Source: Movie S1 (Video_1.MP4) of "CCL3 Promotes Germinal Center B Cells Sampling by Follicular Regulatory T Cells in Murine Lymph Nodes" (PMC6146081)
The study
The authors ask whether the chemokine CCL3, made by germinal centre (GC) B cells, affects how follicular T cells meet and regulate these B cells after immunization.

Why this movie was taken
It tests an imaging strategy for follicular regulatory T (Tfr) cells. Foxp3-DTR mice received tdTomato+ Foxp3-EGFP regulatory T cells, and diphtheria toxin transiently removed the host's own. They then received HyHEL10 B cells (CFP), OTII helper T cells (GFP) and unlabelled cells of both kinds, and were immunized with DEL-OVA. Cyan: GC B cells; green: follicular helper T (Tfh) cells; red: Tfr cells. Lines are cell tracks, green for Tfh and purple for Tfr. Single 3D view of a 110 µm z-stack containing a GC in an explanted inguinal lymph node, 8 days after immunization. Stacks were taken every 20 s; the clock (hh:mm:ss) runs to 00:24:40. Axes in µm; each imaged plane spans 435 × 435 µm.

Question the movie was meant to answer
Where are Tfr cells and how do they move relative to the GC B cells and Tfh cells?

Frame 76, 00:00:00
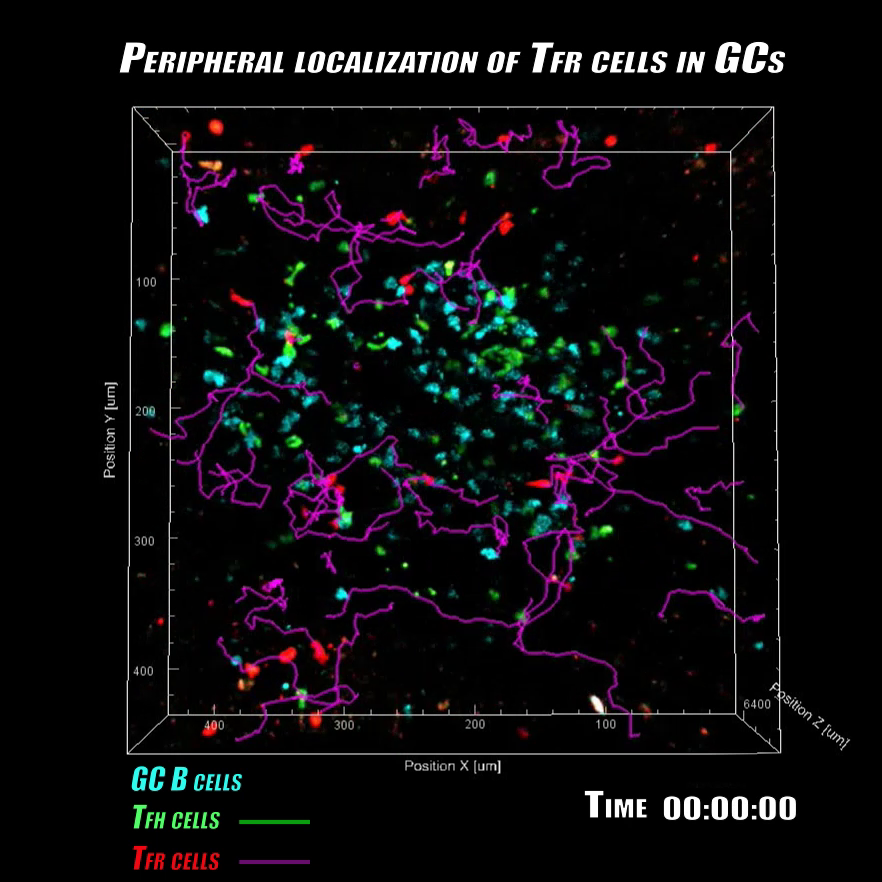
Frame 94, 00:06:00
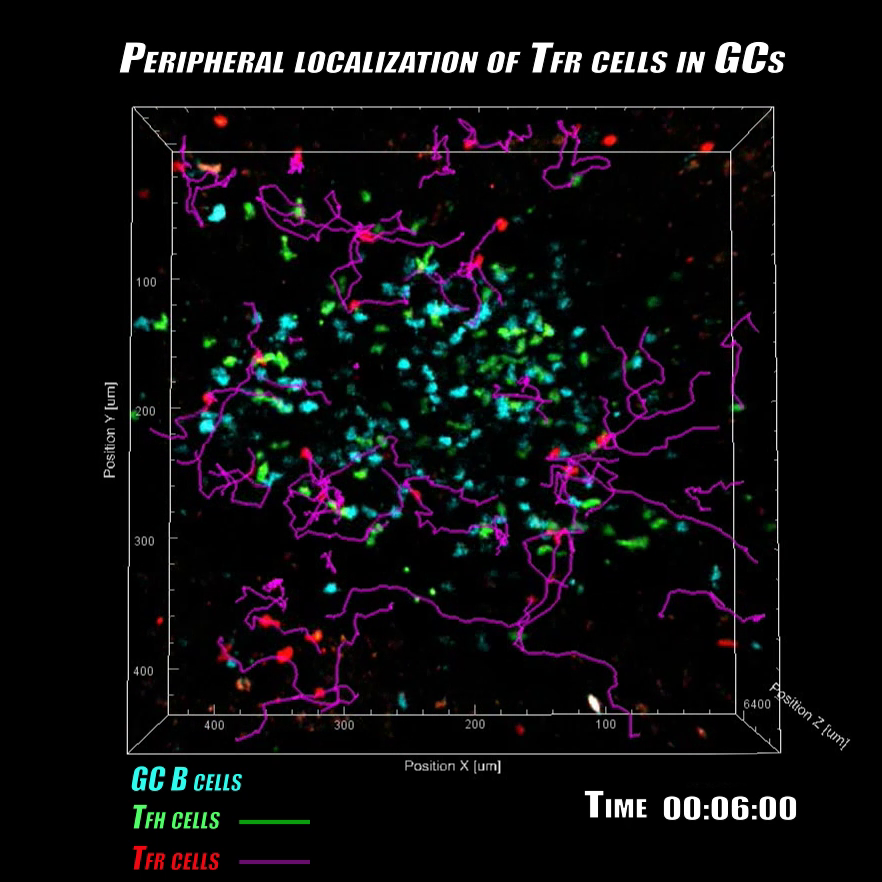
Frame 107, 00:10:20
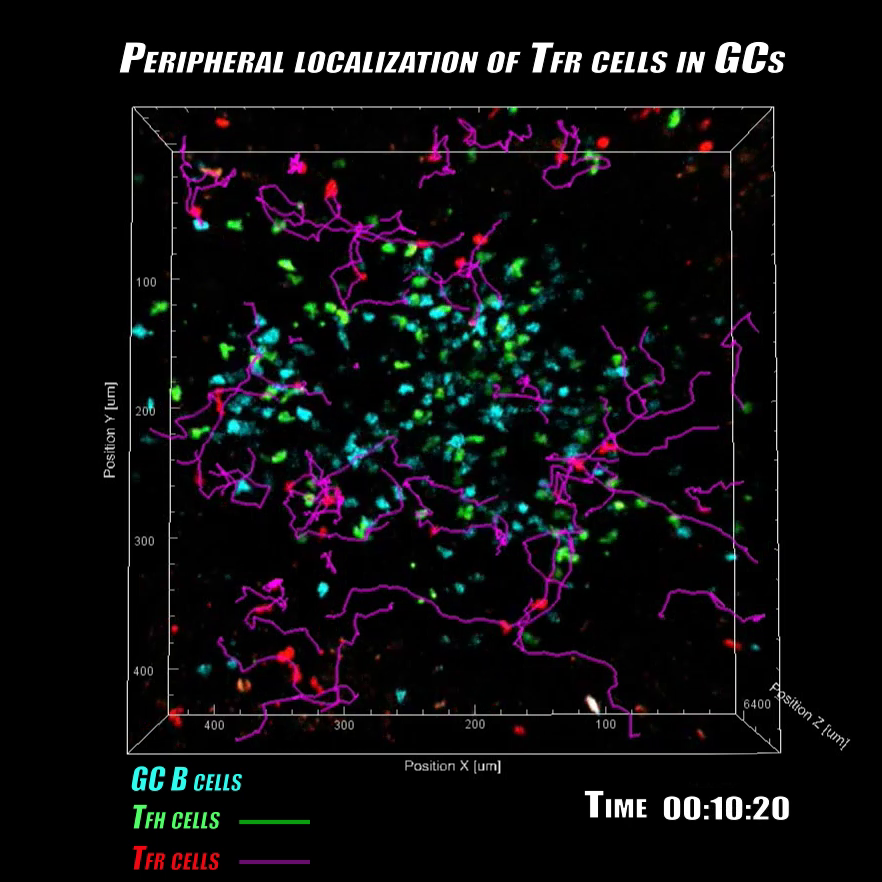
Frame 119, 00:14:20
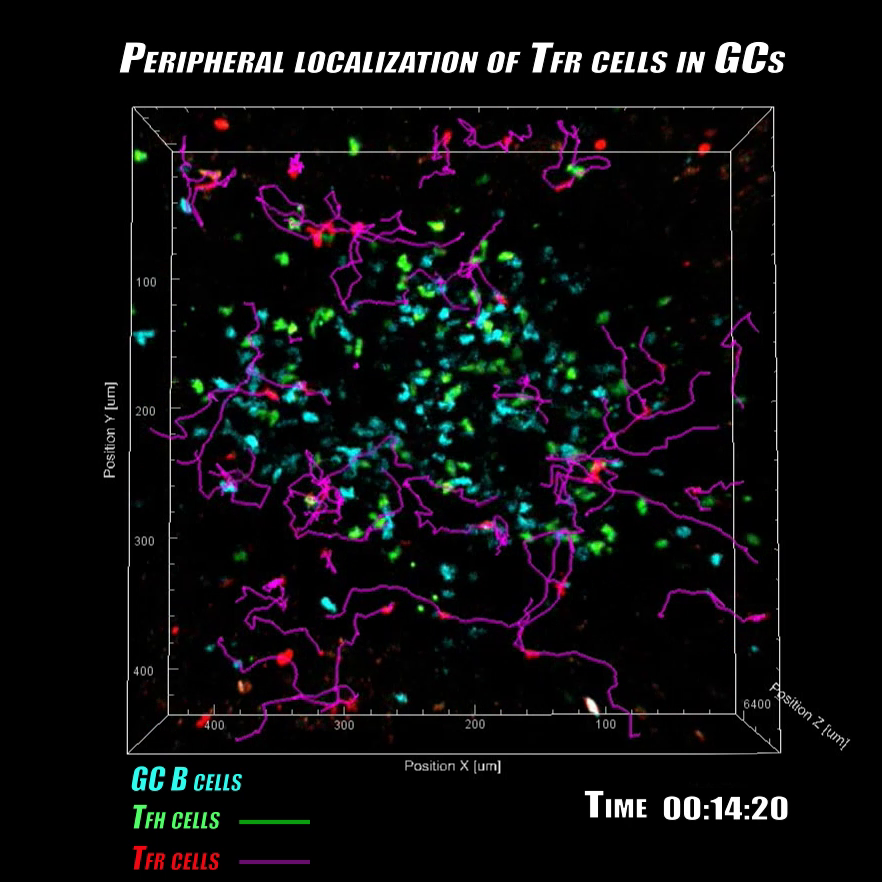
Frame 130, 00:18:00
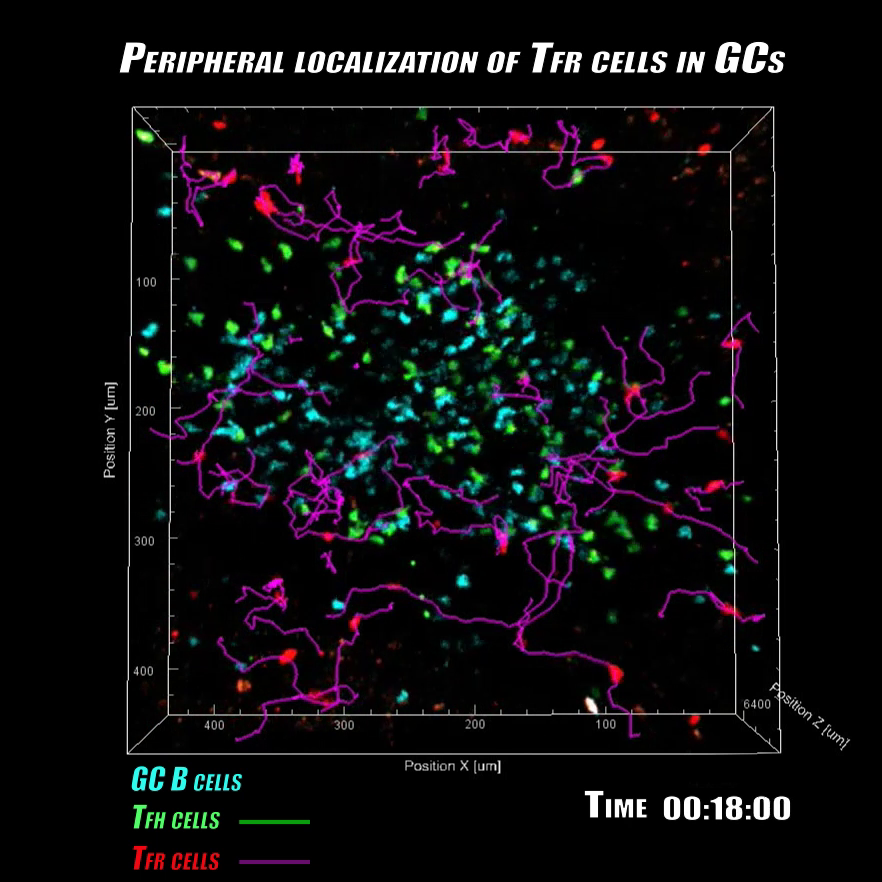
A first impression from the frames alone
Tfr paths converge on a few hubs instead of spreading evenly along the rim. Seen: drawn Tfr paths radiate from compact nodes. One node lies outside the upper margin with branches in several directions, one is the notch knot, and one on the far flank fans out into many longer runs. Tfr cells use these places at different times; for example, some gather outside the upper margin around 13:20-17:20 and others hold against Tfh cells near it around 23:00. The notes treat the rim as a general exchange zone. Inference: access may be channelled through fixed portals or docking cells, such as stromal junctions, dendritic cells, vessels or local chemokine sources. If so, encounters would be concentrated at a few sites and a rim-averaged contact rate would miss them. Projection can create false crossings.

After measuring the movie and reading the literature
Apparent Tfr track hubs are compatible with chance
In one germinal centre the drawn paths of regulatory T cells do look knotted at three places, but the number of different cells passing the busiest places is within what random re-placement of the same paths gives, and two of the three places are empty in the last seven minutes.

A test in 3D, labelled stroma and several germinal centres are what the portal idea needs, and none can be had from this projected movie of one germinal centre. What can be tested does not support it.

Follicular regulatory T cells here travel mainly around the germinal centre. The first reader saw their drawn paths radiate from three nodes. That picture is real: the fan, the notch and the upper node are the three densest places in the drawn lines. But the lines are whole tracks shown in every frame of the second half, stacking 25 minutes and 110 um of depth onto one plane.

I retracked the red cells. Of 64 tracks that match the authors' lines, six pass within 15 um of the notch, four of the fan and three of the upper node. The three busiest places anywhere total 15 visits, against 14.6 when tracks are re-placed at random around the centre. Restricting the test to 41 tracks near the rim and sliding them along it gives 18 against 17.2 (P=0.42). Planted hubs taking 30% of tracks stand out in the whole field (24.5), but only weakly along the rim (20.7), so moderate hubs are not excluded.

Some results go the other way. The rim profile is borderline uneven (P=0.06). At the three named sites taken as given, visits (15 against 7) and dwell (229 against 71 cell-frames) are high; because the sites were picked from these same tracks, that comparison is biased. Field-wide dwell also exceeds two of three nulls, though mainly at lower left, away from the named sites.

The places do not last. In frames 56-75 two of three sites hold no red cells within 25 um and the notch falls from 2.5 to 0.4, while the field keeps 65-69 objects; drift is only 4-6 um. The notch knot is mostly cells that wander locally, the upper node a brief cluster that drifts off, the fan an early group at the edge. Brief contacts among Tfr or Tfh cells may add to this; contact and cause are untested.

Movie S2 shows knots by eye in another node, some rearranging on tilting, but allows no count. S3 and S4 cannot test it.

Figure 5E plots what appear to be the same tracks, and the text reports peripheral movement; hubs are neither named nor tested. Hotspots are known for naive T cells, in 37 of 41 fields. The most economical reading is projection of few tracks plus local wandering, at about 70%.

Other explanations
(1) Temporary local gathering, for example around other Tfr or Tfh cells, about 18%. For: dwell at the named sites, red cells side by side at the upper site in frames 39-51, notch cells next to Tfh and B cells in projection. Against: depth unresolved; the upper group drifts away; visitor excess not shown.
(2) Fixed portals or docking structures, about 7%. For: hotspots exist for naive T cells (PMC4798282). Against: no visitor excess, 2 of 3 sites empty late and the third nearly so; no structure is labelled. Emptying over 7 min weakens but does not exclude a rarely used portal.
(3) Drift or tracking error, about 5%. Against: drift of 4-6 um; 83% of my motile positions lie within 6 um of drawn lines, against 31% of random points.

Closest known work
PMC4798282 (opened), nearest: naive T cells in lymph nodes visit some 20 um cubes more than a simulated random walk; hotspots in 37 of 41 fields, 10.51% of locations against 2.73%; identity unknown, dendritic cells, vessels and stroma proposed. Same idea, tested in 3D; differs in cell type and has no GC edge. What would be new is only Tfr cells at a GC edge, and that is not demonstrated here. PMC10243635 (opened): random walks on the conduit network; most of it promotes uniform exploration; simulation. PMC9715433 (abstract only): hot spots where lymphocytes cross high endothelial venules. I found no test of Tfr hubs in 5 searches of titles and abstracts.

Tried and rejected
Drift and tracking errors as the cause. Two trackers; nulls by rotation about start, centroid and GC centre, by jitter, and by sliding along the rim; planted hubs as positive control. First-half against second-half visit maps, r=0.40, within all nulls. Outward flow at the fan flank: 6 of 9 tracks, too few to claim. Depth from Figure 5E: same viewing axis, not recoverable. Two failed runs were rerun.

